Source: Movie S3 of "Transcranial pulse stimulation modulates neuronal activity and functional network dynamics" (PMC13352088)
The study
The authors apply transcranial pulse stimulation (TPS), ultrashort (about 3 µs) ultrasound pressure pulses from a clinical handpiece, to mouse brains and examine neuronal activity and brain networks.

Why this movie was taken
It is one of the wide-field fluorescence recordings made before, during and after TPS. The subject is an isoflurane-anaesthetised mouse, most likely GCaMP+, with the calcium indicator in neurons (brighter when calcium rises). The brain is viewed from above through a fiberscope at an angle, with 488 nm excitation and about 40 µm pixels. It is a single panel; the colours appear to be an intensity map from black through red and yellow to white (no scale is given). The original acquisition was 20 frames per second; the movie's playback timing is not stated. The protocol uses bursts of 100 pulses at 4 Hz (about 25 s each), two at low energy (0.05 mJ/mm²) then one at high energy (0.25 mJ/mm²), separated by about 1 min. No clock, scale bar or stimulus marker is visible in the frames supplied.

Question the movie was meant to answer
Does the brain's calcium signal change over the TPS session, and if so when, where and how?

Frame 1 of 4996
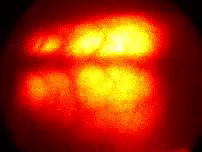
Two cortical hemispheres of an anaesthetised mouse lie side by side, divided by a dark band along the midline, where the sagittal sinus and the fissure probably absorb or lack signal. Beneath the surface, pyramidal cells and interneurons form local circuits, linked to the opposite hemisphere through the callosum and driven by the thalamus. When they fire, voltage-gated channels and NMDA receptors admit calcium, which binds GCaMP and brightens it. Each pixel pools many cell bodies and much neuropil, so this is population activity. In other work, isoflurane strengthens inhibition and leaves cortex alternating between silence and synchronous bursts.

TPS will test whether brief pressure pulses shift that regime, perhaps through mechanosensitive channels or membrane strain, though sound- or touch-evoked input could also contribute.

For now, both hemispheres hold a substantial resting signal, strongest in paired large territories, with weaker paired patches toward one end of the brain; which end is anterior is not certain. Thin dark lines crossing the bright tissue are probably surface vessels, whose haemoglobin absorbs light, so blood-volume changes could mimic calcium changes. One hemisphere is brighter, but the oblique view, uneven illumination or expression could explain that. A single frame gives only a baseline, not evidence of firing.

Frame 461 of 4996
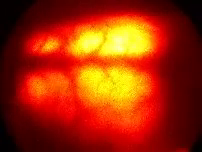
The cortex alternates between rest and brief rises in population calcium. Both hemispheres brighten together around frames 145 to 163, again briefly at 190, and around 289 to 307, each time returning to rest within about a second if these are original 20 Hz frames. The largest, at 163, lifts the dimmer hemisphere's core by about 13%. In isoflurane-anaesthetised rats such bursts begin at a shifting local focus, sweep the cortex within about 100 ms and depend on the thalamus (PMC7835516), so near-simultaneous rises on both sides are expected. Calcium entry brightens GCaMP during the burst; pumps and exchangers then clear it.

These are probably spontaneous bursts. A lamp fluctuation would lift every region by the same fraction, whereas the core's outer tip rises about twice as much as the equally bright small patches, which points to neurons.

Between bursts the signal slides by roughly 4% in both hemispheres and in the surrounding field alike, more likely bleaching or illumination than a change in the neurons. With no stimulus marker these events cannot be tied to TPS, and they set the background any response must exceed.

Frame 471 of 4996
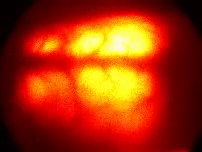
Cortical neurons in both hemispheres probably fire a synchronous burst here, raising population calcium together. Within about five frames, GCaMP brightens across the large territories on both sides of the midline, and it is still raised at frame 471. The dimmer hemisphere shows this clearly, with its bright core filling in and its flank toward the lateral edge lifting too. The smaller paired patches change much less. No focus or travelling front is resolved at this sampling, so the two sides rise nearly together, as callosal or shared thalamic drive would allow.

If these are original 20 Hz frames, the rise takes about a quarter second, which suits calcium entry during a burst better than the slower blood-volume changes, and added haemoglobin would normally darken the tissue. The weaker change in the small patches argues mildly against a lamp fluctuation, though the display's intensity scale may exaggerate that difference. Nothing marks a pulse, so a spontaneous isoflurane burst remains the simplest reading.

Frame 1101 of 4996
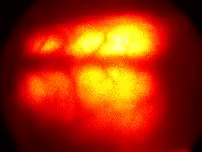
The cortex keeps switching between raised and resting calcium, in a series of short bursts shared by both hemispheres. After the event at 471, strong bursts come at about 532 to 550, 676 to 685, 856, 937 and 991 to 1009, with a few weaker ones between, and the signal is back at rest at 1101. That is roughly one strong burst every six seconds at 20 Hz, each lasting about a second or less, close to the 0.2 Hz rhythm recorded in the subiculum of deeply isoflurane-anaesthetised mice (PMC3504086). In the dimmer hemisphere the core and its lateral flank rise and fall together, while the smaller patches change less.

The signal falls back after each burst, so the neurons restore their calcium instead of accumulating it. Recurrent excitation probably ignites both hemispheres, then adaptation and inhibition silence them while pumps and exchangers clear calcium.

The peaks show no clear growth and the active map is unchanged, so nothing here points to a TPS effect, although a response locked to individual pulses could be missed.

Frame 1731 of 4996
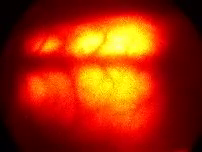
The cortex continues its series of shared bursts, now unevenly grouped. Both hemispheres brighten at about 1135 to 1144, then in a cluster at 1207 to 1243, 1261, 1288 to 1297 and 1333 to 1342. A pause of about 12 s follows at 20 Hz, and another cluster comes at 1576 to 1603, 1639 and 1675. The large territories lead in size, including the dimmer hemisphere's core and lateral flank, and the smaller paired patches brighten with them by a smaller fraction.

The neurons spend about a quarter of the time raised, much as in the previous stretch, so the network is not being held silent for longer overall. Clustering followed by a pause fits burst-suppression, in which adaptation and inhibition build up over several bursts and then wear off; that mechanism is inferred.

Every burst falls back to the same resting level and the map is preserved, so there is neither a growing focus nor calcium building up in the neurons, and no sustained TPS effect is apparent.

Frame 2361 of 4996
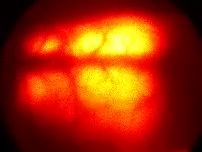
The cortex first falls silent for longer than before, then bursts again. No shared rise appears from 1675 until 2008, about 17 s at 20 Hz, and near 1790 both hemispheres dip slightly below rest. Two long bursts follow at about 2008 to 2035 and 2071 to 2107, each lasting one to two seconds, and a third at about 2305 to 2341, before the return to rest at 2361. The same territories take part on both sides.

The circuits therefore remain able to ignite. The long pause probably reflects deeper suppression, with inhibition and weak thalamocortical drive delaying the next burst, and excitability recovered meanwhile could help make the following bursts long. A low-energy TPS train could also have triggered or suppressed bursts, but nothing here times a pulse and the events are no larger than earlier ones.

Resting signal neither climbs nor sags across the interval, so calcium extrusion balances entry and there is no sign of overload or of a spreading depolarisation.

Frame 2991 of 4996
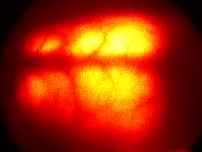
The cortex goes on producing shared bursts separated by pauses. Both hemispheres brighten at about 2413 to 2422 and 2485 to 2494, more weakly at 2530 and 2701, then strongly at 2899 to 2917 and 2944 to 2962, and are back near rest at 2991. Between 2530 and 2899, about 18 s at 20 Hz, only the weak event interrupts the quiet, so the network alternates between active and suppressed spells. Probably inhibition and adaptation set the length of each pause.

Burst size and the participating map match the earlier series: the large territories respond most, the core's outer tip by the greatest fraction, and the smaller patches less. Resting level is unchanged.

The thin vessels keep the same contrast against the tissue between bursts, to within about 1%, so blood volume over the cortex shows no clear change. This argues against a lasting TPS effect in this stretch, either as a calcium rise or as a sustained suppression, though a brief pulse-locked response could be missed.

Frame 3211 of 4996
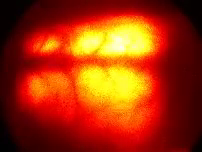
The cortex ends a pause with another burst shared by both hemispheres. Apart from small flickers near 2980 and 3169, the neurons hold near rest after the burst at 2962 until 3205, about 12 s at 20 Hz, comparable to earlier pauses. By 3211 both large territories brighten together, with the dimmer hemisphere's core filling in and its lateral flank lifting, and the smaller paired patches rising less. This is the map of the earlier events, so recurrent excitation has probably again overcome inhibition, with thalamic and callosal links recruiting both sides.

The rise takes about 0.3 s, suiting calcium entry during a burst and too fast for most blood-volume changes; added haemoglobin would in any case darken the tissue. Any leading side is unresolved.

Nothing distinguishes this burst from the spontaneous series. In other work sounds can evoke bursts under deep isoflurane (PMC3504086), so a sensory- or TPS-triggered burst cannot be excluded.

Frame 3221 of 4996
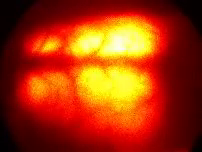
The cortex holds the raised calcium state it entered by frame 3211 instead of falling straight back. Ten frames later both hemispheres' large territories are still bright, perhaps slightly fuller, and the dimmer hemisphere's core and lateral flank remain lifted. The smaller patches in the dimmer hemisphere look marginally brighter at 3219, but not beyond flicker by 3221, so I see no spread of activity into them.

If these are original 20 Hz frames, the plateau lasts at least half a second. With no clear decay, the neurons are probably still firing, with recurrent excitation replacing calcium as pumps and exchangers remove it. Slow calcium release from GCaMP could also prolong the signal after firing weakens, and a lamp change is not excluded.

The interval would cover two periods of a 4 Hz train, but so few samples cannot test for pulse locking. An isoflurane burst remains the simplest reading, and TPS involvement stays unproven.

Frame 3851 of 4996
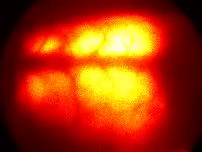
The cortex leaves its bursting regime abruptly at about frame 3610, and two things change together. Both hemispheres step up in population calcium and, after a sag near 3628, reach by 3655 a level above any earlier burst, held through 3851, about 10 s at 20 Hz. The bursts before it, at 3250, 3268 to 3295 and 3493 to 3511, each lasted under two seconds. At the same moment a patch under a millimetre across, at the outer margin of the dimmer hemisphere, loses up to 30% of its displayed resting signal.

The shared elevation probably reflects sustained afferent drive, and ultrasound excites mouse cortex widely through hearing (PMC10690554). The dark patch probably marks a local action of the pulses. In that study focal dips came from heating at under 1% per degree, so heat alone cannot readily explain one this deep; blood, tissue displacement or calcium loss could.

The patch regains its resting level by about 3826. From about 3800 the tissue around it brightens beyond the shared rise, by 3851 most strongly on its core-facing side. High-energy TPS is the likely trigger, although nothing marks a pulse.

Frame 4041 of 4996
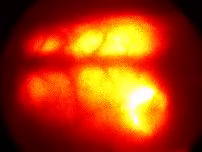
Neurons encircling the patch that darkened are now taking up far more calcium than in any earlier burst, and the active zone expands into neighbouring tissue. The first strong rise lies between the patch and the core; by about 3890 a second stands out in the flank, and by 3907 the raised tissue is one continuous zone around the patch, most intense as an arc facing the core at 4041. By then it covers roughly 3.5 mm² if displayed pixels are 40 µm. The patch itself also rises above rest, but lags.

The shared elevation meanwhile decays, and the opposite hemisphere is back at its resting level by about 3990, some 19 s after the step. The two responses are therefore separate: one bilateral and transient, the other focal and self-amplifying.

One-sided, contiguous growth suggests an early spreading depolarisation: released potassium and glutamate would depolarise adjacent neurons, opening voltage-gated and NMDA channels. In mice, high-pressure focused ultrasound evoked a similar surge from its focus, linked to tissue damage (PMC10690554). The focal origin here points the same way, but injury is not visible and focal seizure remains possible.

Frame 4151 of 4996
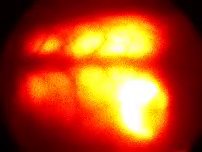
The neurons of the dimmer hemisphere carry on a slow, regenerative calcium surge. The zone nearly doubles in area over about 5.5 s at 20 Hz, its arc thickening toward the midline and the rest of the core. The patch that darkened first brightens steadily but stays dimmer than the tissue around it, so it is lagging, not recovered.

Contiguous growth strengthens spreading depolarisation over focal seizure. Potassium and glutamate probably depolarise each next rim of cells while calcium entry outpaces the pumps. Nothing behind the front dims, but the display saturates there and would hide a peak, and rising brightness widens the apparent contour.

The opposite hemisphere stays close to rest until about 4132. From 4141 to 4159 it brightens by about a tenth together with both sets of smaller patches, while the field outside the brain barely changes, so this is a shared burst and not the lamp. It is the first clear burst since the elevated state ended, and shows that cortex outside the zone can still fire. It also slightly inflates the zone's last gain in area.

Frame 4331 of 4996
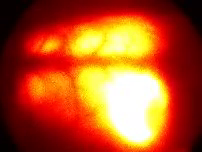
The depolarising wave probably keeps recruiting the dimmer hemisphere. GCaMP saturation spreads steadily through the core toward the smaller patches and the midline, without a distinct jump. Following a fixed rise in signal, the front moves at roughly 3.5 to 4 mm/min if pixels are 40 µm and frames 20 Hz. Spreading depolarisation in other work travels at about 3 to 5 mm/min (PMC6734429), and waves started by a laser shock wave in rat brain at 1.6 to 3.3 mm/min (PMC3885400). A seizure normally recruits cortex unevenly, though it is not excluded.

The initially darkened patch brightens and the dim notch it makes shrinks steadily from all inner sides, so that tissue looks late-recruited or overlaid by scattered light, not a barrier.

The opposite hemisphere falls after the burst at 4159 but only part way. Its floor then creeps above rest, with further shared bursts near 4267 and 4330. The creep is as large over the dark vessel as over bright tissue beside it, which suggests light scattered from the zone, with real bursts on top. No wave appears there, and a TPS trigger remains likely but unmarked.

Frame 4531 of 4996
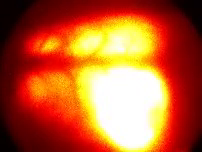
The depolarising wave probably goes on recruiting cortex in the dimmer hemisphere, mainly from the core toward the smaller patches and more slowly toward the midline. Saturated GCaMP advances steadily over about 10 s at 20 Hz. The signal ahead of it rises earlier and more gradually the farther the wave has travelled. Diffusing potassium and glutamate could prime those neurons, but a widening glow of scattered light from the saturated zone would look the same.

The initially darkened patch brightens further and its notch shrinks by about a quarter, still lagging the tissue around it.

No saturated tissue visibly recovers, about 35 s after the surge began, which fits prolonged depolarisation; saturation could still conceal partial recovery or seizure rhythms.

The opposite hemisphere keeps climbing slowly, with sharper shared bursts near 4402 and 4483 that also lift both sets of smaller patches but not the field outside the brain. The bursts show that circuits away from the zone can still fire together. The slow climb tracks the growing zone and is strongest along the midline, so scattered light probably explains much of it; there is no second wave.

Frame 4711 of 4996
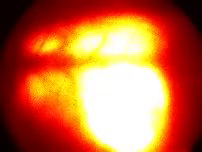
The depolarising wave probably keeps recruiting neurons toward the smaller patches of its own hemisphere and the midline. Saturated GCaMP advances evenly through the remaining core over about 9 s at 20 Hz, more slowly than before, while the outer end margin hardly moves.

The smaller patches brighten gradually, the nearer one and adjoining lateral tissue most, yet keep their shapes with no sharp front crossing them. That fits priming by potassium and glutamate ahead of the wave or scattered light, not clear invasion. The initially darkened patch continues to fill in, its notch losing about a third of its area, so late recruitment or scatter remains likelier than permanent resistance.

The opposite hemisphere goes on climbing. Shared bursts at about 4591 to 4618 and again from about 4700 ride on that climb and lift both sets of patches, without a matching jump outside the brain, so distant circuits still fire together and a lamp change is unlikely.

About 45 s after the surge began no recovery is visible, although saturation could hide it. Focal seizure is less likely but possible, and a TPS trigger still rests on timing and location alone.

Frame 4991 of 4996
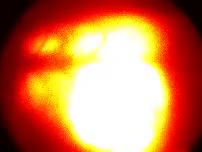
The depolarising wave probably keeps recruiting neurons toward the smaller patches, though its saturated edge now advances more slowly, at roughly 2 mm/min on the same assumptions. The nearer patch brightens and blurs into the glow ahead of the front, while the farther one rises less and keeps its shape. The notch left by the initially darkened patch almost stops shrinking after about 4825, so its margin may express less indicator, lie beyond the responsive tissue or be injured.

The opposite large territory continues the climb it began soon after 4180, with shared bursts still riding on it, and by 4991 its saturated area meets the wave across the midline. No front crosses the fissure. The rise is strongest near the midline and lifts the dark vessel as much as the tissue beside it, as scattered light would. Real activation may add to it: after damaging focused ultrasound the opposite hemisphere showed a weaker rise of similar duration (PMC10690554).

About 58 s after the surge began, no recovery is visible, and saturation could hide it. Spreading depolarisation remains the best reading, prolonged seizure an alternative.

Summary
Cortical neurons in both hemispheres fire through recurrent, callosal and thalamic circuits; calcium entering during firing brightens GCaMP, and pumps and exchangers then clear it. Times below assume 20 Hz frames, and distances 40 µm displayed pixels.

Until frame 3600 (180 s) both hemispheres show a continuing series of shared bursts, mostly about two seconds or less, separated by pauses of up to about 17 s. They are probably isoflurane burst-suppression. Burst size, map and resting level stay stable apart from an early slide of about 4%.

At about 3610 two things happen together. Both hemispheres step up to a level above any burst and stay raised for nearly 20 s, returning to rest by about 3990. A small patch at the outer margin of the dimmer hemisphere darkens by up to 30%, regaining its resting level by about 3826.

From about 3800 to 3850 (190–193 s) the tissue around that patch surges in calcium, and by 3907 it forms one zone. This expands contiguously through the core at roughly 3.5 to 4 mm/min, slowing late, until the movie ends without visible recovery. Neurons are probably passing depolarisation to their neighbours through released potassium and glutamate, as in spreading depolarisation, although a seizure or direct tissue injury could look similar. The opposite hemisphere climbs slowly from about 4180, with shared bursts on top.

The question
Yes. The calcium signal changes at about 180 s in three ways: a bilateral transient elevation, a focal darkening, and a one-sided surge that begins around the dark patch some 10 s later and keeps growing.

The timing points to TPS. In two other recordings of this set the bilateral signal also begins a sustained rise within about 4 s of frame 3600; one then recovers without a surge, and the other develops a similar one-sided surge from about 3900. A dim, noisy recording, perhaps an indicator-free control, shows no such step. If the high-energy train begins there, 25 s trains with one-minute gaps would put the low-energy trains near 10 and 95 s, where this movie shows nothing beyond burst-sized events. No marker confirms this schedule, and it does not separate direct action on neurons from sound or touch.

Saturation hides the surge's peak and any partial recovery.

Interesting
1. The surge rings the patch that first darkened, which itself brightens late. The dark patch probably marks where the pulses acted most strongly. In another study focused-ultrasound heating dimmed the signal by under 1% per degree (PMC10690554), so a 30% loss needs something else, such as blood, tissue displacement or calcium loss. Mapping the acoustic field, a haemoglobin-wavelength image and a calcium-insensitive reference signal in the same mouse would separate these.

2. Calcium shows no visible recovery for about 58 s. In mice, high-pressure focused ultrasound evoked a calcium surge spreading from the focus over about a minute, with tissue damage in two of three brains examined (PMC10690554), and a laser shock wave started spreading depolarisation in rats (PMC3885400). I favour spreading depolarisation, with moderate confidence; whether tissue is injured is unknown. Longer unsaturated imaging with DC-potential electrodes, an NMDA blocker and histology would test this.

3. The bilateral elevation and the surge are separable: the first ends as the second grows. The elevation could be sound-evoked, since ultrasound excites mouse cortex through hearing (PMC10690554). Deafened mice or a sham handpiece click would test that.

4. The opposite hemisphere's slow late climb tracks the growing zone, lifts the dark vessel as much as tissue and is strongest at the midline, so scattered light probably explains much of it; its sharp bursts are real shared activity. Electrodes there would show whether any slow activation is added.

